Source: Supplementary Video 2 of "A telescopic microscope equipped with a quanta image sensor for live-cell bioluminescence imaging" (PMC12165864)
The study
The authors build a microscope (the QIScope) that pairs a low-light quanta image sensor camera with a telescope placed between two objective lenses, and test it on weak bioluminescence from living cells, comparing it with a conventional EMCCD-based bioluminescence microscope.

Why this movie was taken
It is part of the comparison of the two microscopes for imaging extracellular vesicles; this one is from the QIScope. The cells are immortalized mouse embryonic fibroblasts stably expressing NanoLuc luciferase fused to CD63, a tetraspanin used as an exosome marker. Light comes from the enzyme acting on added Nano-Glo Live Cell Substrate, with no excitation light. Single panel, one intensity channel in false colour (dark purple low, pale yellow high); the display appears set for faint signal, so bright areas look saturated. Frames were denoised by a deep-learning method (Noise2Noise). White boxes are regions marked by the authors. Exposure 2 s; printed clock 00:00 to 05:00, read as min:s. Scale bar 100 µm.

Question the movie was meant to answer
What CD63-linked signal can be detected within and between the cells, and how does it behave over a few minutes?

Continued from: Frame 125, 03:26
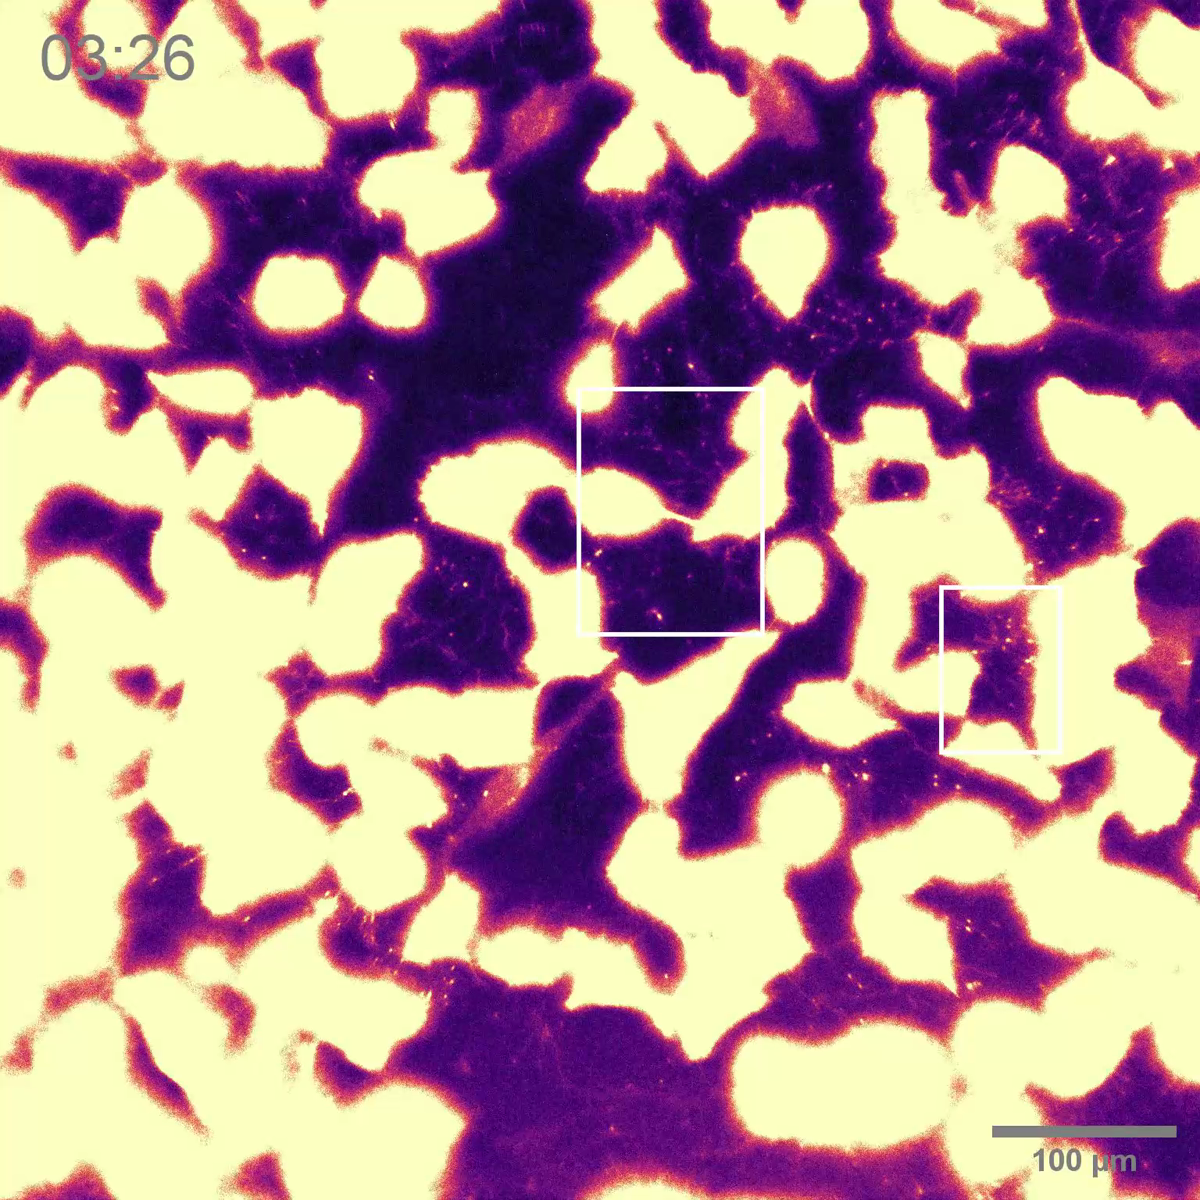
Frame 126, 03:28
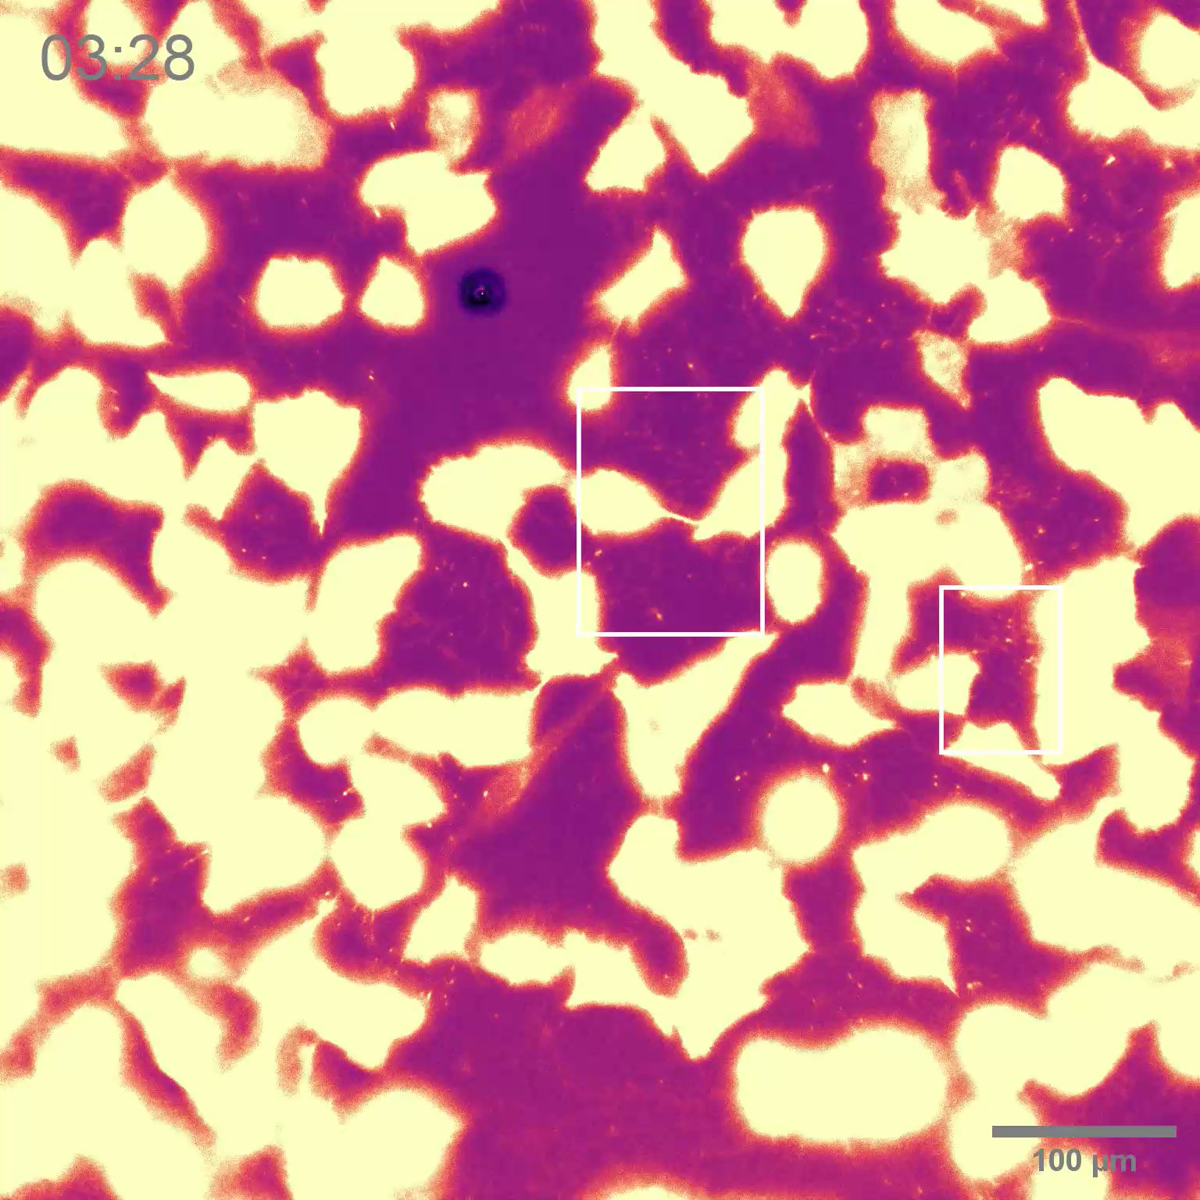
The fibroblasts probably did not change; the sudden shift in signal over this single 2 s exposure looks like a detection or denoising artefact. The gaps brighten everywhere while several cells, including the tall column-like one and the ring-shaped one, dim. A change in substrate or oxygen should push NanoLuc emission the same way in cells and in the CD63 outside them, and bulk release of CD63 could not fill every gap evenly in 2 s.

In the empty upper gap, a tiny bright spot appears inside a dark disc about 25 µm wide. An arriving vesicle would add light without darkening its surroundings, so a stray detector event, such as a cosmic-ray hit, that upset the processing is more likely.

Through this, the lone punctum, the close group in the larger box and the cell margins keep their places. The faint threads are partly masked by the raised background rather than lost. The column-like and ring-shaped cells now fall below saturation in places, so they probably carry less reporter there than their neighbours.

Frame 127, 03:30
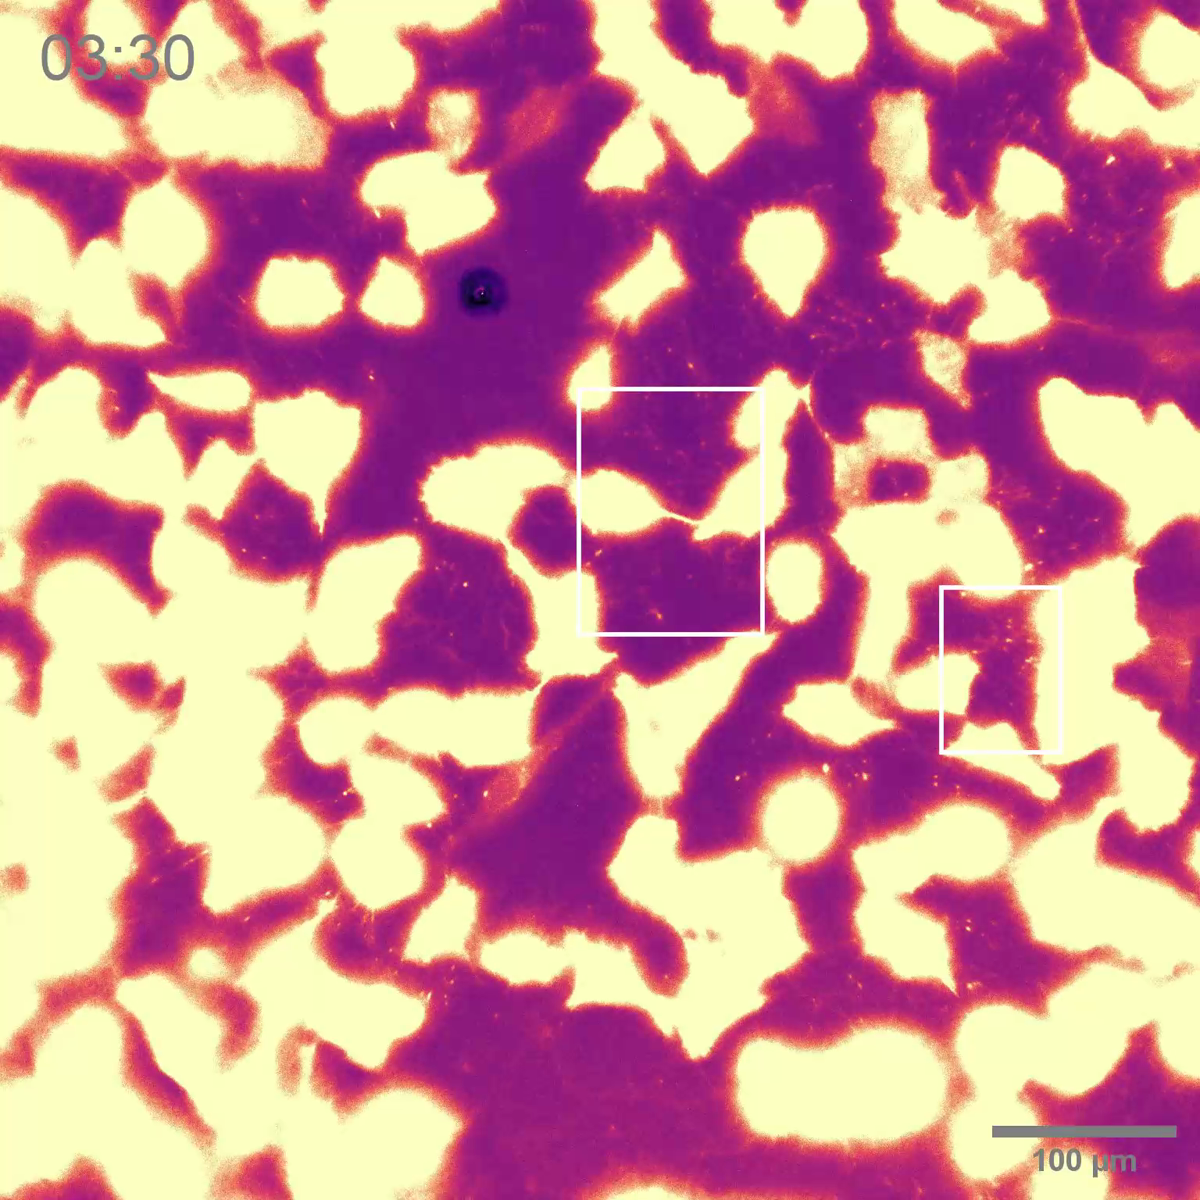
The fibroblasts and the CD63 between them show no clear change over these 2 s. The gap glow falls slightly and the winding threads in the polygonal and thread-filled gaps stand out better, along their earlier paths. This supports the view that the raised background at 03:28 masked them and that no CD63 was gained or lost. The lone punctum, the close group in the larger box, the bright punctum at its left edge and the strand joining neighbouring cells all stay put.

The column-like and ring-shaped cells remain below saturation, while their neighbours do not visibly dim, though saturation could hide a modest fall. A sudden loss of NanoLuc activity in just these cells is less likely than an altered intensity scale, because across the whole field dark areas are lifted and bright areas lowered, leaving intermediate ones almost unchanged.

The dark disc with its bright centre persists at the same spot. One extreme detector event that denoising carries into neighbouring exposures could produce both the disc and the rescaled field, as could a fault lasting several exposures. A vesicle still would not explain the dark surround.

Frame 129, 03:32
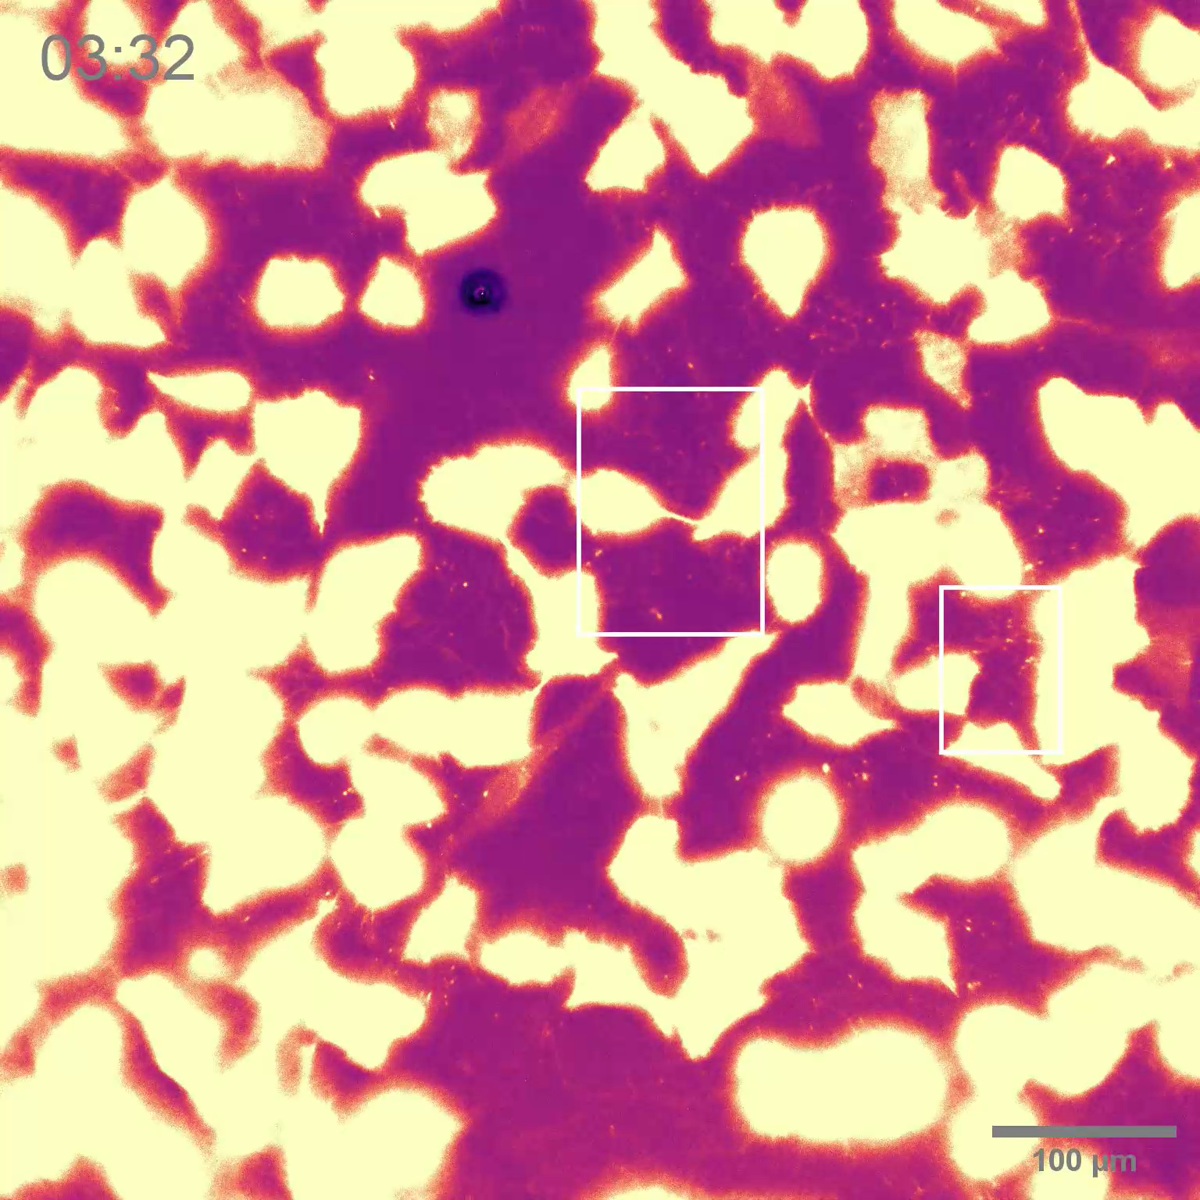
The fibroblasts and the CD63 between them show no clear biological change over these 2 s. The glow rises again almost evenly: the large upper gap, where little CD63 has been resolved, the broad lower gap and the slender, weakly expressing cell all gain a similar amount. The winding threads in the thread-filled gap lose contrast but keep their paths. Vesicle release would brighten the gaps first near the secreting cells. A rise in substrate or oxygen should brighten each source in proportion to its enzyme, lifting cells far more than empty ground. An equal lift everywhere is what an added background would give, so a shift in background level or intensity scaling is more likely.

The lone punctum, the close group in the larger box and the bridge between the two cells there stay in place, so the anchored CD63 is still held. The dark disc and its bright centre also persist unchanged at the same spot, so the disc and the altered scale probably share one cause in detection or processing.

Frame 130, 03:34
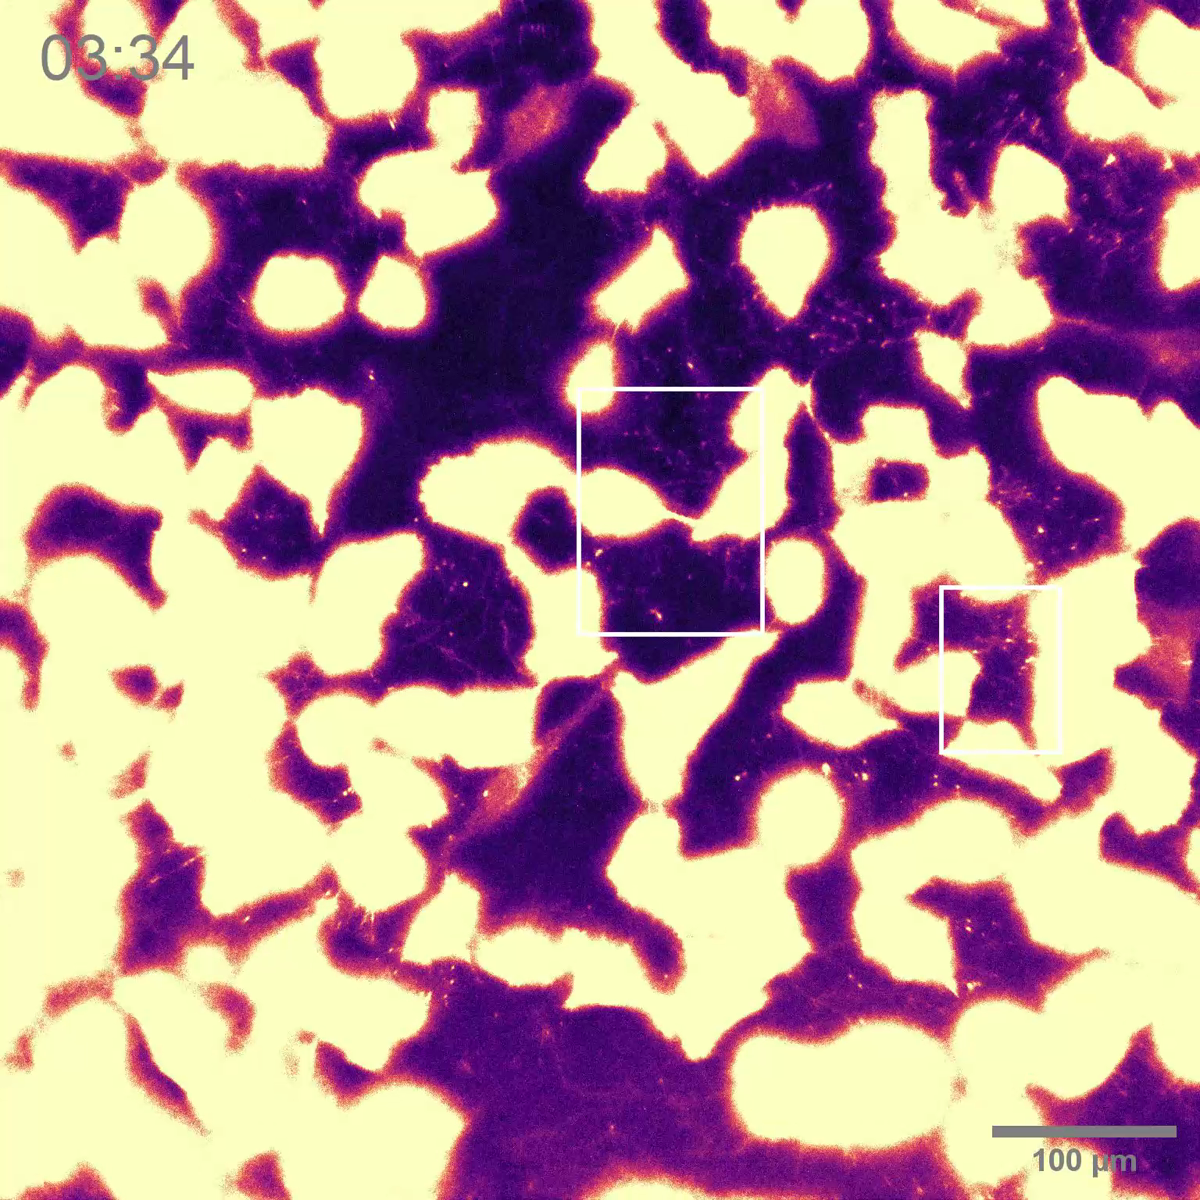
The fibroblasts and their CD63 come through the disturbance unchanged: within one exposure the gaps darken, the column-like and ring-shaped cells saturate again, and the disc with its bright centre vanishes. Cells and gaps shift in opposite directions together, which a change in substrate, oxygen or NanoLuc activity would not explain. The disc and the altered intensity scale appeared together for three exposures and now end together. A stray detector hit spread over neighbouring exposures by processing would explain both, though this is unproven.

The winding threads beside the teardrop-shaped cell and in the polygonal gap return along their earlier paths, with the lone punctum and the larger box's close group still in place. This CD63 was therefore masked, not lost and replaced, and it remains anchored. No lasting punctum is left where the disc was, which weakens the idea of an arriving vesicle further. The broad lower gap again glows more than the upper one, so that difference predates and outlasts the fault.

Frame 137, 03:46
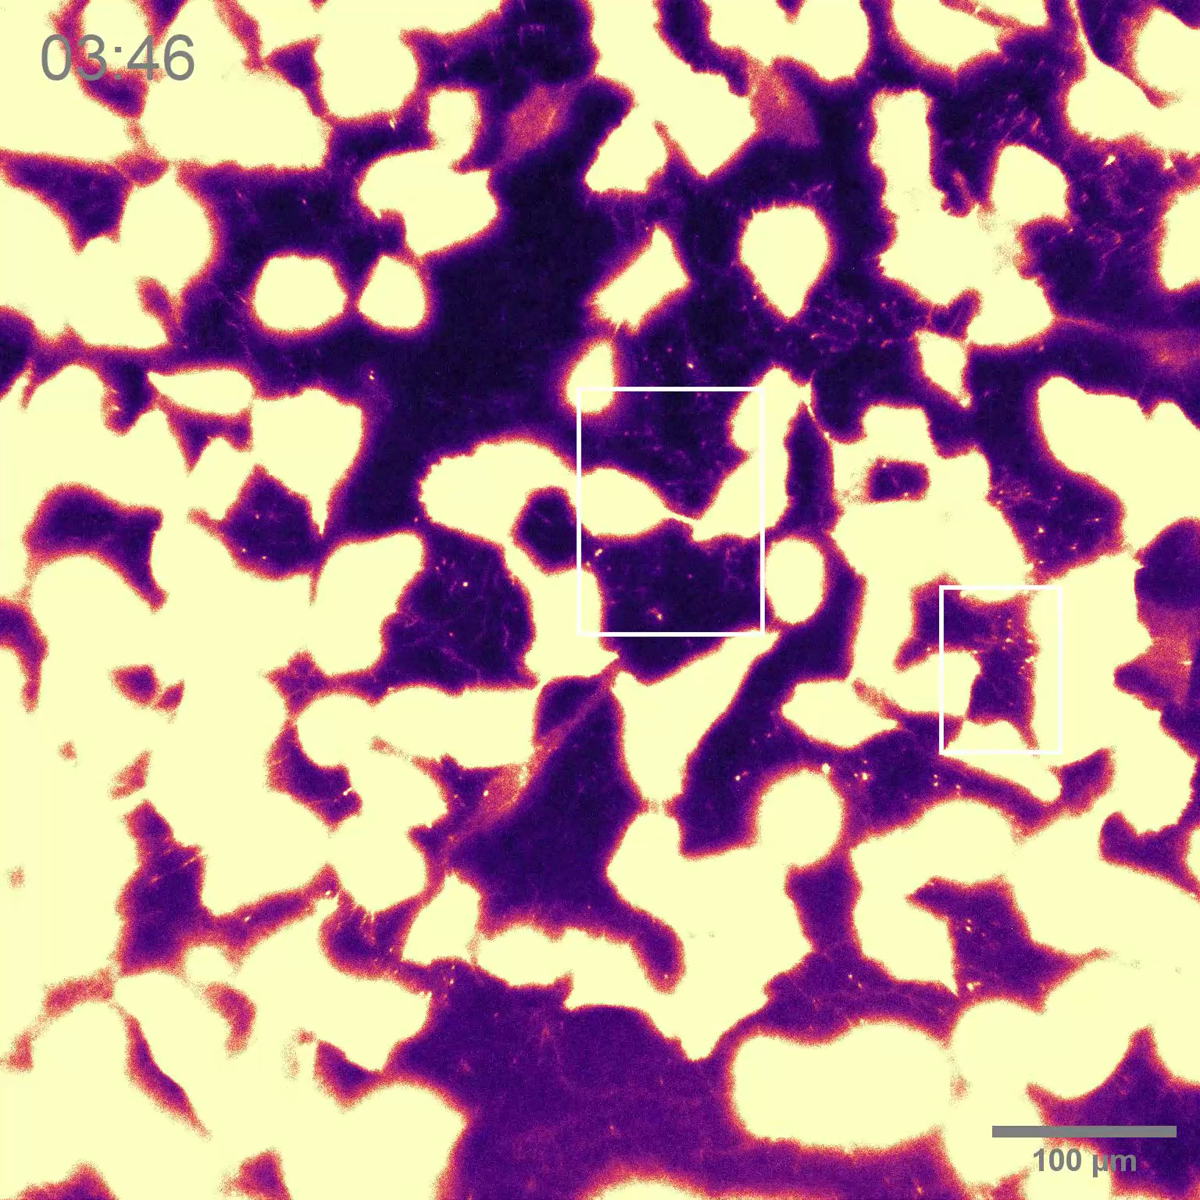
The fibroblasts and the CD63 between them hold steady for the 12 s after the disturbance. The displayed signal settles by only a few per cent, to about its level just before the disturbance, which is within the ordinary exposure-to-exposure swings. A real drop in substrate, oxygen or NanoLuc activity would probably have eased back over several exposures rather than ending in one, so a brief detection or processing fault remains the better explanation.

The close group and the left-edge punctum in the larger box keep their places, as do the fine strands between the two cells just above it, so these contacts neither lengthen nor break. The small bead on the slender cell edge beyond that box's upper right side also remains at the same spot. Its persistence fits CD63-rich membrane held on that process better than passing cargo, though a vesicle that had already docked there would look the same. No release or uptake can be followed.

